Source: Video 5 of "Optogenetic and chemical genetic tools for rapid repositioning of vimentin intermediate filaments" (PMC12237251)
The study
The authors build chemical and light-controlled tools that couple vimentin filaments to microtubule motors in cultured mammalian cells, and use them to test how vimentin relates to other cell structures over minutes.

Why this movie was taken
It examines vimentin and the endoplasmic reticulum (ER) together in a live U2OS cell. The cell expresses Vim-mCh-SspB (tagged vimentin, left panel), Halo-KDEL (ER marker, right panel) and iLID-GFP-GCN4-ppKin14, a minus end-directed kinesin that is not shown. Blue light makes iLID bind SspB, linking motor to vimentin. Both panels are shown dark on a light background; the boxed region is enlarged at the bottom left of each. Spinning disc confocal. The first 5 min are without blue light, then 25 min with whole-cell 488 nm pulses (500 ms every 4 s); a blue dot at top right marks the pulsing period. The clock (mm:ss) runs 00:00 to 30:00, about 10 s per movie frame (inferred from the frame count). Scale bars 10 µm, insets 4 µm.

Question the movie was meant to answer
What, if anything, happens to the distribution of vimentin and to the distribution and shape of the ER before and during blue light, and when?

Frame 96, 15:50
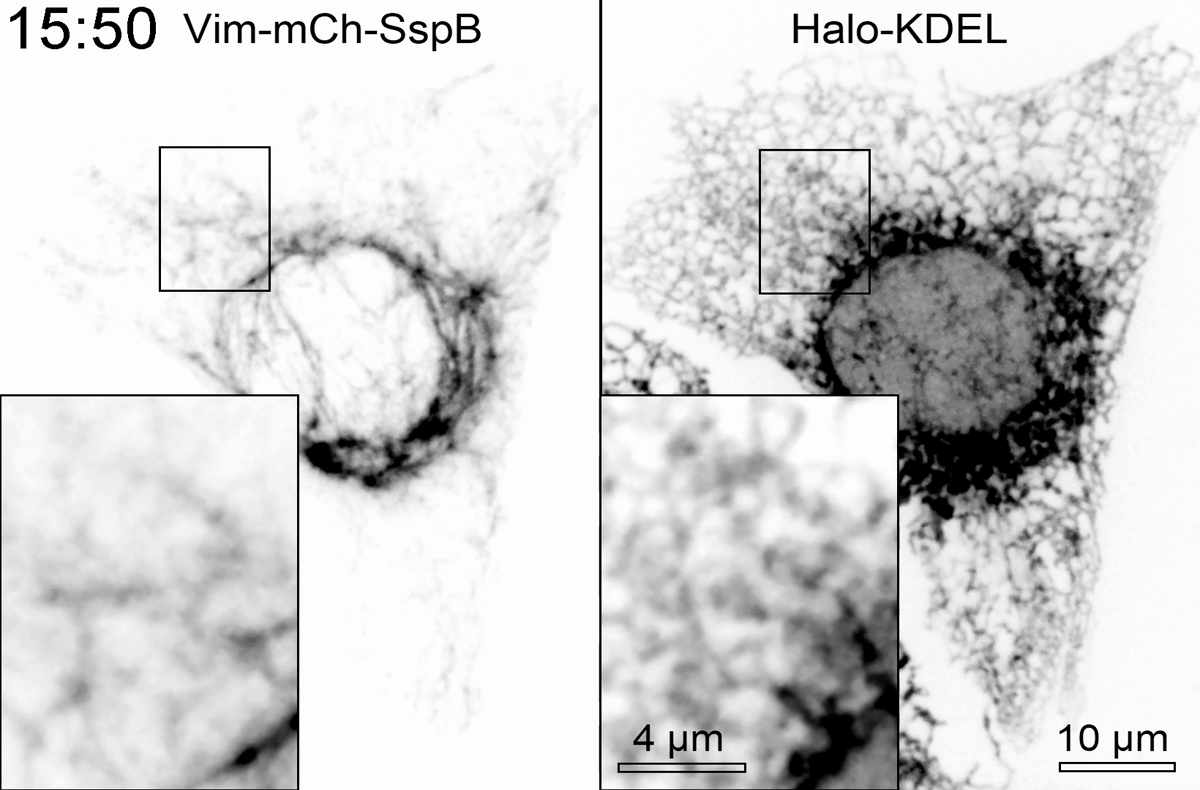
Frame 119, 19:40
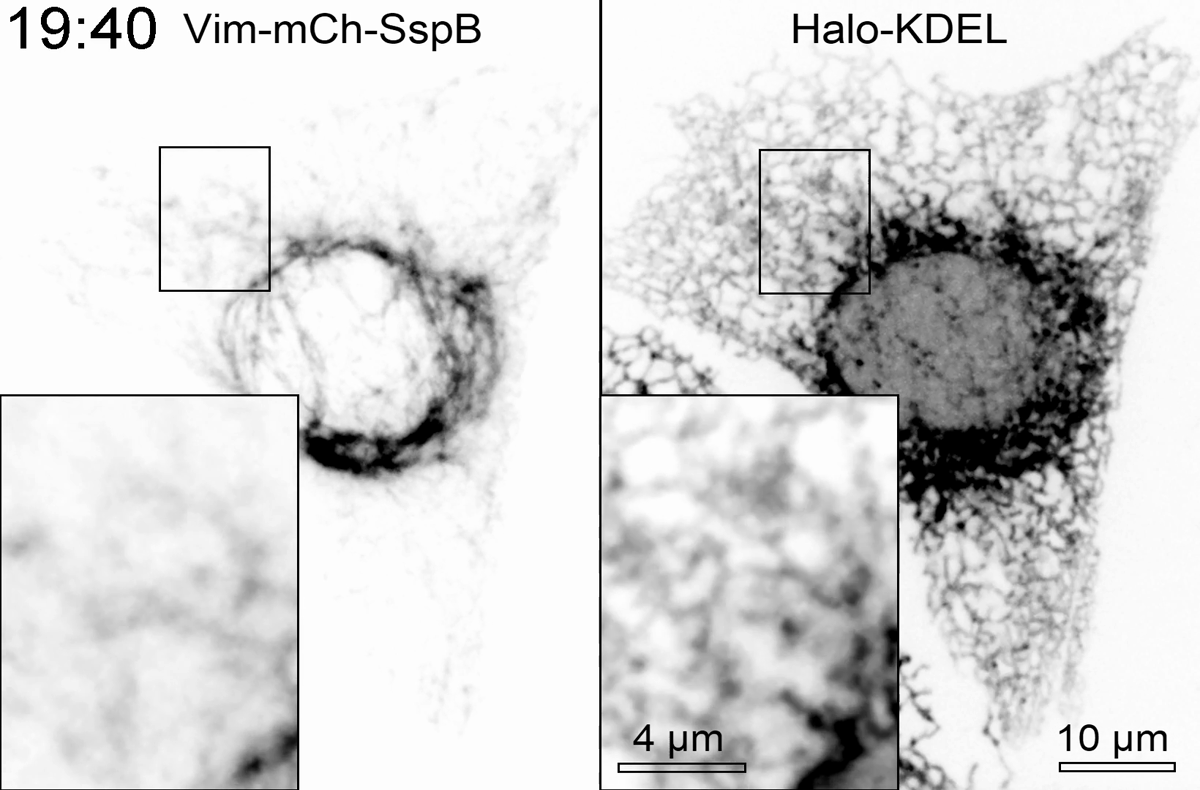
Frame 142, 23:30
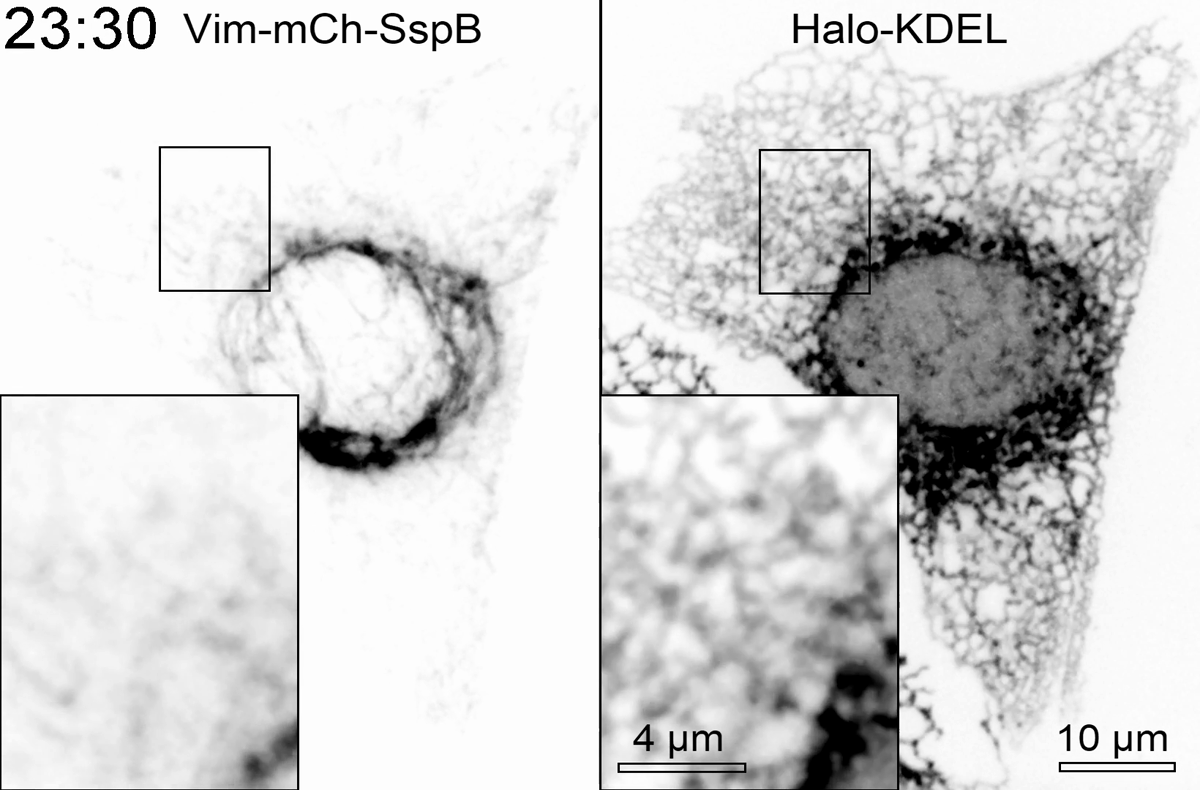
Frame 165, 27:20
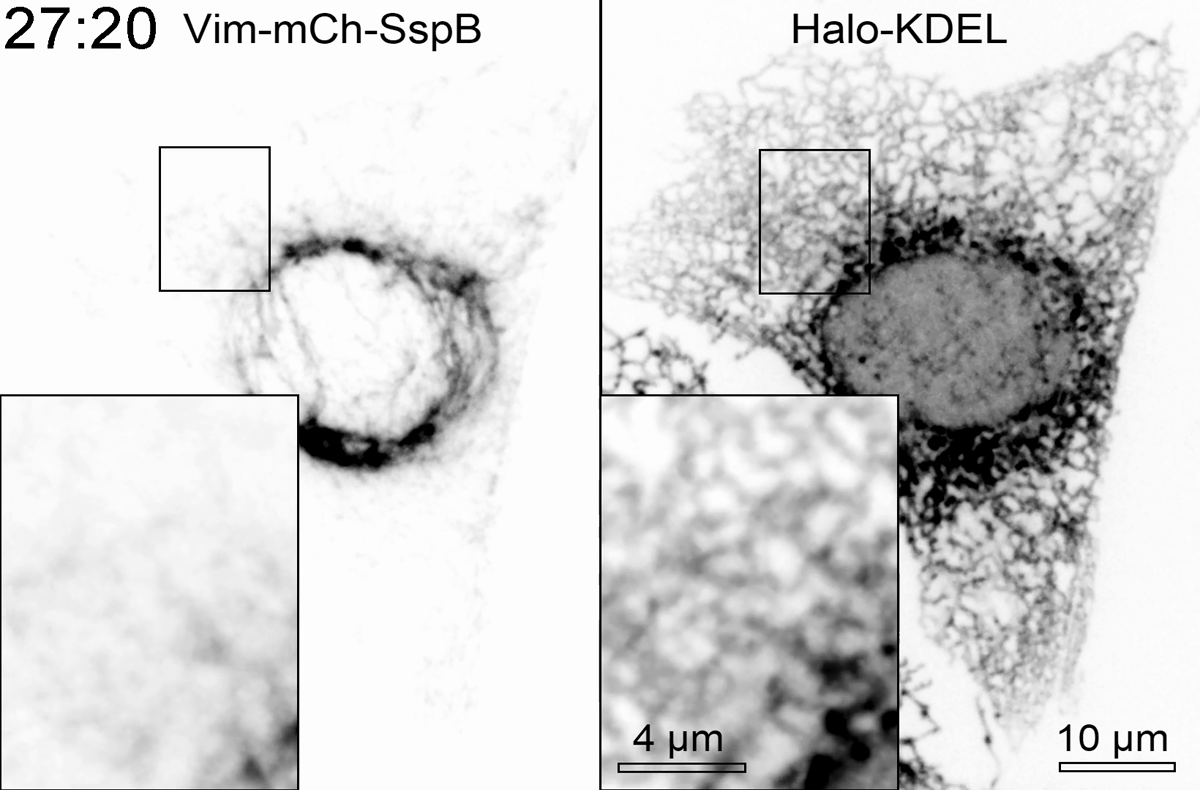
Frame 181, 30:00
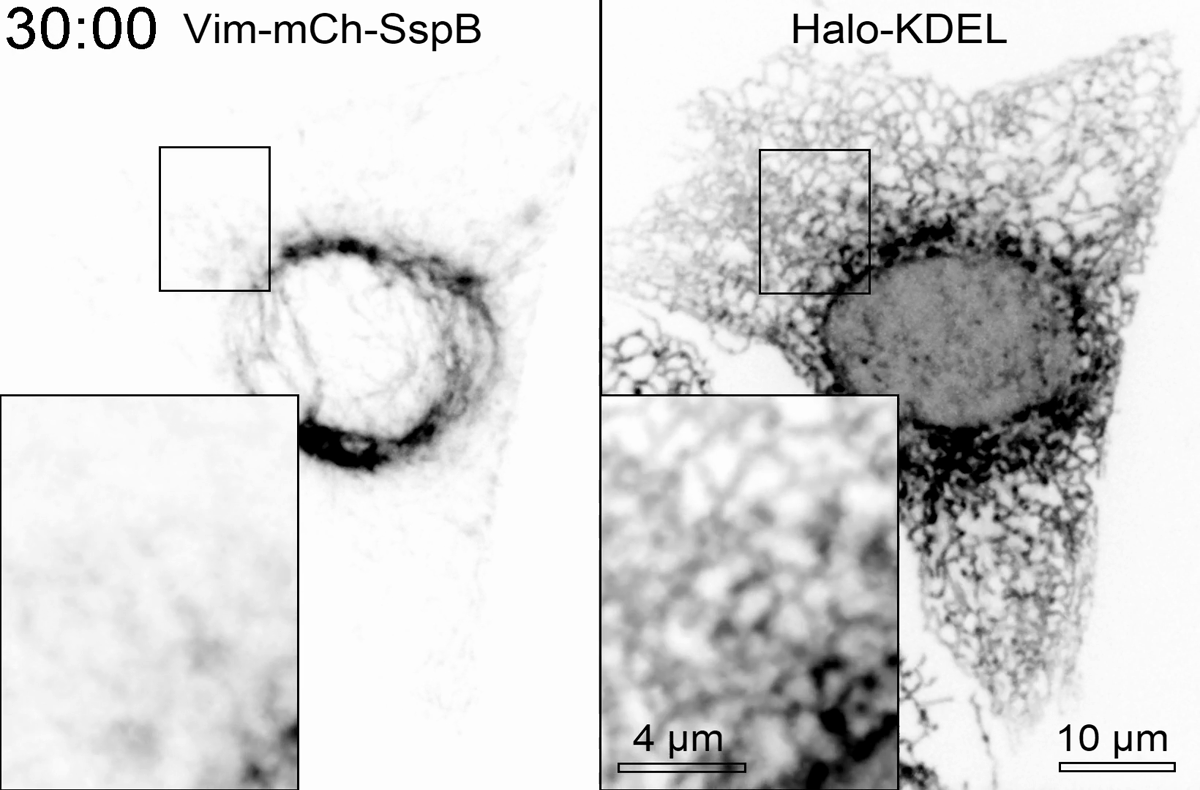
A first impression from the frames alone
The ER escapes from a cage that stays shut: packing peaks, then reverses under continued light. Seen: ER below the nucleus is nearly solid around 13:00-14:30. By 22:10-30:00 its border is ragged, with tubules and clumps reaching into the refilled lower extension, while the vimentin band beneath the nucleus stays compact. Inference: vimentin drags ER mainly while it moves, and static dense vimentin does not hold the displaced membrane. Viscous drag, or bonds that turn over within minutes, would give this; permanent anchoring would not. Microtubule-based tubule extension could supply the outward force.

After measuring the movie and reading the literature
Dragged ER spreads back while vimentin stays clustered
In one filmed cell, vimentin pulled to the nucleus took part of the endoplasmic reticulum (ER) with it, but after about nine minutes the ER began to spread out again although vimentin stayed clustered; the authors already plot this.

The cell carries a light switch that couples vimentin to a motor moving toward the nucleus. The first reader saw the ER pack around the nucleus and then loosen while the light stayed on. In this one cell that is right. The perinuclear/peripheral ER ratio climbs from 2.9 to 5.25 at 8.8 min of light, then falls to 3.85, while the vimentin ratio keeps rising. In the lower extension, ER 9-12 µm from the nucleus drops from 82 to 44 and returns to 87; the upper side recovers much less.

No movie here repeats the assay. With local light, one ER movie shows a weak rebound and the RNF26 knockout none, and Fig. 8C is nearly flat. The cause is untested: there is no photoactivation, microtubule depolymerisation or z-stack.

The picture of a still cage needs correcting. For much of the reversal the vimentin band narrows: its lower edge retreats about 2.4 µm between 8 and 20 min. The dense ER edge does not advance; it retreats by 11 to 35 px, depending on threshold, while vimentin retreats 35. The two edges share a trend but are only loosely linked step by step (0.20-0.65). ER flow in the extension is inward and then near zero, with a slight outward value just below the nucleus at the end. Refilling by tubule growth or exchange, not bulk re-expansion, is inferred.

Does still vimentin hold its ER? Evidence is mixed. ER where vimentin remains is denser at the end than before light in 3 of 3 sectors. But it falls after 14 min in all three, including the upper sector where vimentin area is unchanged, and clipped core pixels drop from 0.76 to 0.43. That favours release. However, ER over the nucleus dims about 8% in the same period as the nucleus widens, which could explain about 30% of the clipped-pixel drop and most of the intensity fall. Height change is therefore a live contributor to the core loosening, but it would not by itself refill the extension.

A drag-plus-relaxation model fits better than fixed anchoring, with extra parameters and one cell; it cannot separate viscous drag from bond turnover.

The source paper already says that a subset of ER follows vimentin and then redistributes, and Fig. 7C,D shows and plots this same cell, with the peak near 9-10 min. An in-then-out ER movement is also known in autophagy by another route (PMC8732269). The finding is real and already reported; only spatial detail and an untested model remain.

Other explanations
1. A fixed bound pool remains and only unbound ER relaxes, with no release from vimentin (~25%). For: ER inside vimentin stays denser than before light in 3 of 3 sectors. Against: it falls late in 3 of 3 sectors and clipped core pixels fall after the vimentin edge has almost stopped.
2. Change of nuclear or cell height, or focus (~10% as main cause; a likely contributor to the late core loosening, up to ~30% by). For: nucleus widens, over-nucleus ER dims. Against: steady sharpness, and the 9-12 µm lower zone refills to its starting level.
3. Bleaching or display clipping (~3%). Neither can make the periphery brighten; the paper calls ER bleaching negligible.
4. Loss of the opto-coupling (~2%). mCherry falls ~40%, but vimentin does not spread back.
Microtubule-driven tubule extension is a possible outward force under any of these and is untested.

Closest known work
PMC12237251 (source; opened): the same observation, in the same cell, in text and plot. Left as new: only spatial detail and an untested model.
PMC10505911 (Cremer 2023; opened, passages): vimentin anchors perinuclear ER through RNF26; no acute pull or rebound in the passages read.
PMC8732269 (opened, passages): in autophagy, ER moves to the nucleus and back to the periphery through CLIMP63 and p180 on microtubules; the same course, another trigger, no vimentin.
PMC7090928 (abstract only): motors and growing microtubule ends can extend ER tubules.

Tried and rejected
Mean ER in a box below the nucleus peaked at about +4 and then stayed flat at ~138, with no late fall; the box mixes core and thinning shell, so shells and bands were used. First flow and focus script returned no output; rerun in parts. Nuclear outlines before about frame 46 were unreliable. Neighbour cell as a bleaching control rejected: mostly under the inset and moving. The statement that the ER edge closely follows the vimentin edge was weakened: short-step correlation is only 0.20-0.65 and the retreat depends on threshold. Dimming rescale before +14 is uninformative because clipped pixels scale below the cut. Searches for an earlier acute vimentin-ER rebound found none.

